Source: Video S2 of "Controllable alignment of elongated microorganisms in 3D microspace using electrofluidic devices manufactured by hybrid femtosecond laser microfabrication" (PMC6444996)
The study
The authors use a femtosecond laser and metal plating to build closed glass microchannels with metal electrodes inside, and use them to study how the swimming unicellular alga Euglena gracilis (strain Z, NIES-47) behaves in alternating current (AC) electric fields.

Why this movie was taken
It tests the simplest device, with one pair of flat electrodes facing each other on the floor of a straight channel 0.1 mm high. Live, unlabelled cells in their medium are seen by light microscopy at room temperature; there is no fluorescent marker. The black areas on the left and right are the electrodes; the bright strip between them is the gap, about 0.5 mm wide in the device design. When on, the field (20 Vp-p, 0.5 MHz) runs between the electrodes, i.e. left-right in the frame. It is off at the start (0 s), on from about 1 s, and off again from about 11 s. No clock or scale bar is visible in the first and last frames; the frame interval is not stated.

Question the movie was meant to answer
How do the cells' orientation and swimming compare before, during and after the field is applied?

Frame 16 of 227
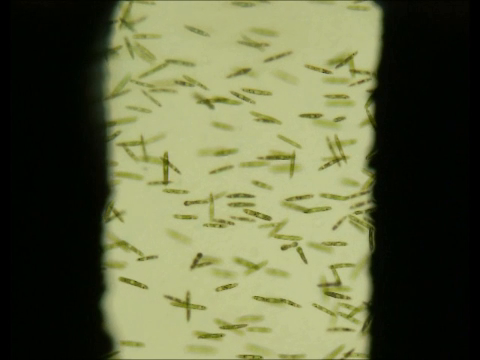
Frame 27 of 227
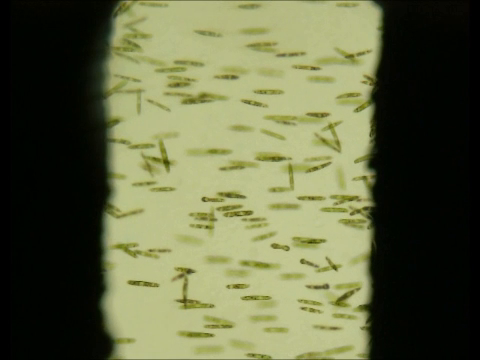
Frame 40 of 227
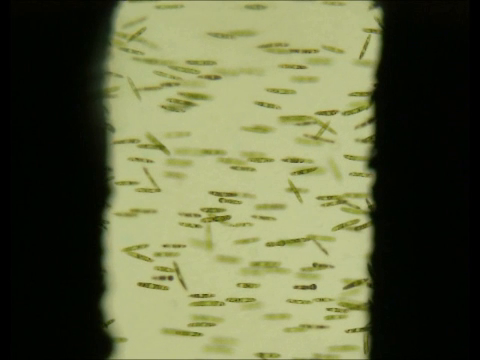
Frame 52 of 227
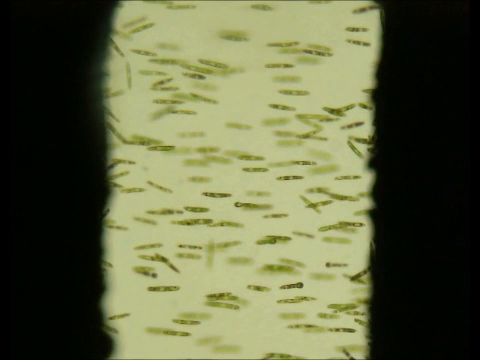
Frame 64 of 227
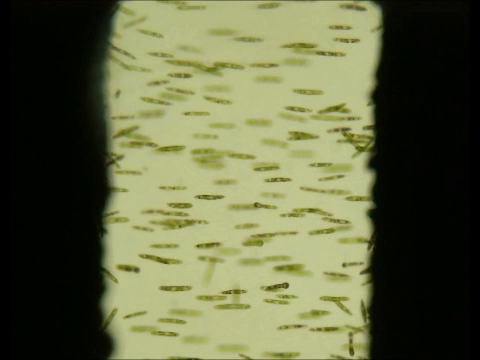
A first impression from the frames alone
Crosswise cells hold perpendicular, and swim that way, longer than an unstable balance point should allow. Both cells stay roughly across the field for tens of field-on frames while advancing along their own length. The notes first explained this by the near-zero dipole torque at perpendicular, but that point is unstable. If the common turn at switch-on (about 4 degrees per frame near midway) gives the torque for these cells too, a small deviation should grow e-fold in roughly 7 frames. The lower cell stays close to perpendicular for about 50 frames, around seven e-folds, so passive balance would need an implausibly exact starting angle. Possible causes are active steering that keeps correcting the heading, averaging of the torque over body roll and helical swimming, a weaker or differently directed field at that depth or place, or a cell whose polarisation gives a second stable axis. The growth-time figure is my estimate from the notes' turning rate.

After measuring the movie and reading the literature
Some Euglena swim crosswise before the field wins
In one movie, one Euglena swam straight across an aligning electric field for about 50 frames (about 3 s) before turning at the normal rate; a few cells turned against the field, so active turning is a likely but untested reason.

When the AC field comes on, Euglena cells turn to lie along it. A cell exactly across the field feels no turning torque, but that balance is unstable: any tilt should grow. The first reader noticed two cells that seemed to stay crosswise too long. The decisive control, immobilised cells, does not exist here, and there is one switch-on, so the cause stays untested.

One of the two cells is real. The lower mid-gap cell is a single animal followed frame by frame. From frame 7 to 54 it stayed within 10 degrees of perpendicular while swimming along its own axis. It began turning into the field about frame 55 and was about 60 degrees over by frame 79. The field was on: order rises from frame 6 and falls steadily only from about frame 167. The second cell, by the left electrode, swings back and forth in a poorly ordered edge zone, and part of its window is after switch-off.

Across 20 mid-gap tracks, tilt grew with a median rate of 0.109 per frame, one e-fold in about 9 frames, not 7. The crosswise cell escaped at 0.111, which argues against a weak local field or a second stable axis. Passive balance would need a starting error near 0.03 degrees. Of five crosswise cells picked by hand, four lasted 28 frames or more, one only 9, and all five finally aligned at ordinary rates.

Three of the five moved back towards or across perpendicular against the torque. Two other mid-gap cells, confirmed by eye, turned away from the field axis, one to near-perpendicular around frames 151-157. Both overlapped neighbours, so contact is not excluded. Euglena is known to switch to sideways-turning beats, so flagellar turning is my inference; flagella are not visible.

Some measurements go against this reading. Random turning does not lengthen the wait at an unstable point: simulated survival is 5.7% at 28 frames and 0.4% at 58. From 6-9 detected starts, under one cell is expected at 28 frames; four were seen. The torque slope within 8 degrees also looked low, 0.028, though from five survivor-dominated tracks. Heading correction, a flatter torque, undercounted starts or luck could all account for this, and the pattern was chosen after looking.

The paper reports 96.6% alignment at this voltage and no perpendicular orientation, and does not describe these transients. The other two movies opened could not test them. This is a modest case: known active turning probably competing with a known unstable torque.

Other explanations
Contact or flow from neighbours: crowded cells overlap A (f22-46) and both confirmed turning cells. Different depths would make overlap harmless, but depth is unmeasured. About 12%.
True heading-correcting feedback: would explain 4 against 0.3-0.5, but no test of it was possible. About 8%.
Torque flatter near perpendicular than sin 2theta: pooled lambda_eff below 8 deg 0.028 against 0.09-0.11 at 8-25 deg. The bin has 5 tracks dominated by survivors and SD 1.65 deg/frame. About 6%.
Weaker or tilted field at that depth: order 0.86-0.95 in A's blocks, A escaped at the median rate while blurred, and the paper's simulation gives about 3x10^4 V/m floor to ceiling mid-gap. About 4% for A; plausible for F.
Purely passive balance with an exact start: A needs 0.03 deg, and headings crossed perpendicular. About 3%.
Second stable axis from unusual polarisation: 5 of 5 finally aligned at normal rates; the paper saw no perpendicular orientation and credits high medium conductivity. About 2%.
Averaging over roll or helix: A wobbles with a period near 9 frames, but a bounded wobble did not change survival in simulation. Insufficient alone.
Different cells in succession or duplicated frames: rejected for A.

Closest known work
Nearest: PMC6444996 (source, opened): same cells and field; alignment ratios and two time-lapse cells.
PMC6001685 (passages opened): torque also vanishes with the wrong axis along the field, but that orientation is unstable; passive ellipsoid theory, not swimmers.
PMC11588070 (passages opened): E. gracilis rolls at about 1 Hz and switches between swimming and sideways-turning flagellar beats; no electric field.
PMC5325543 (passages opened): straight swimming, tumbling, circling and on-site rotation of E. gracilis under blue light; no field.
PMC9365388 (listing only): magnetotactic bacteria under surface interaction and magnetic torque; an analogy.
What is left as new: per-cell escape rates and long crosswise dwells of a few cells in one movie. Searches gave no title or abstract on this, but cover open PMC only; older radio-frequency orientation papers were not checked.

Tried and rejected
First filter-bank run stopped before its last frame and result file; detections were rebuilt for 226 of 227 frames. The detector draws false bars between neighbours and misses faint cells, so the long list of steep tracks was not used as a count, and the 6-9 near-perpendicular detections at f7 are themselves uncertain. Four of 8 against-torque candidates lie at the left electrode and were not counted; track 2384 was overlapping aligned cells; track 4580 was not inspected. Track G jumps to a neighbour and was not fitted; A's track after about f82 is on a neighbouring aligned cell. A short dark cell near (312,208) swung strongly at f118-139 but was not measured. S3 gave only population counts. After the return of this report no calls remained, so no new test was run.

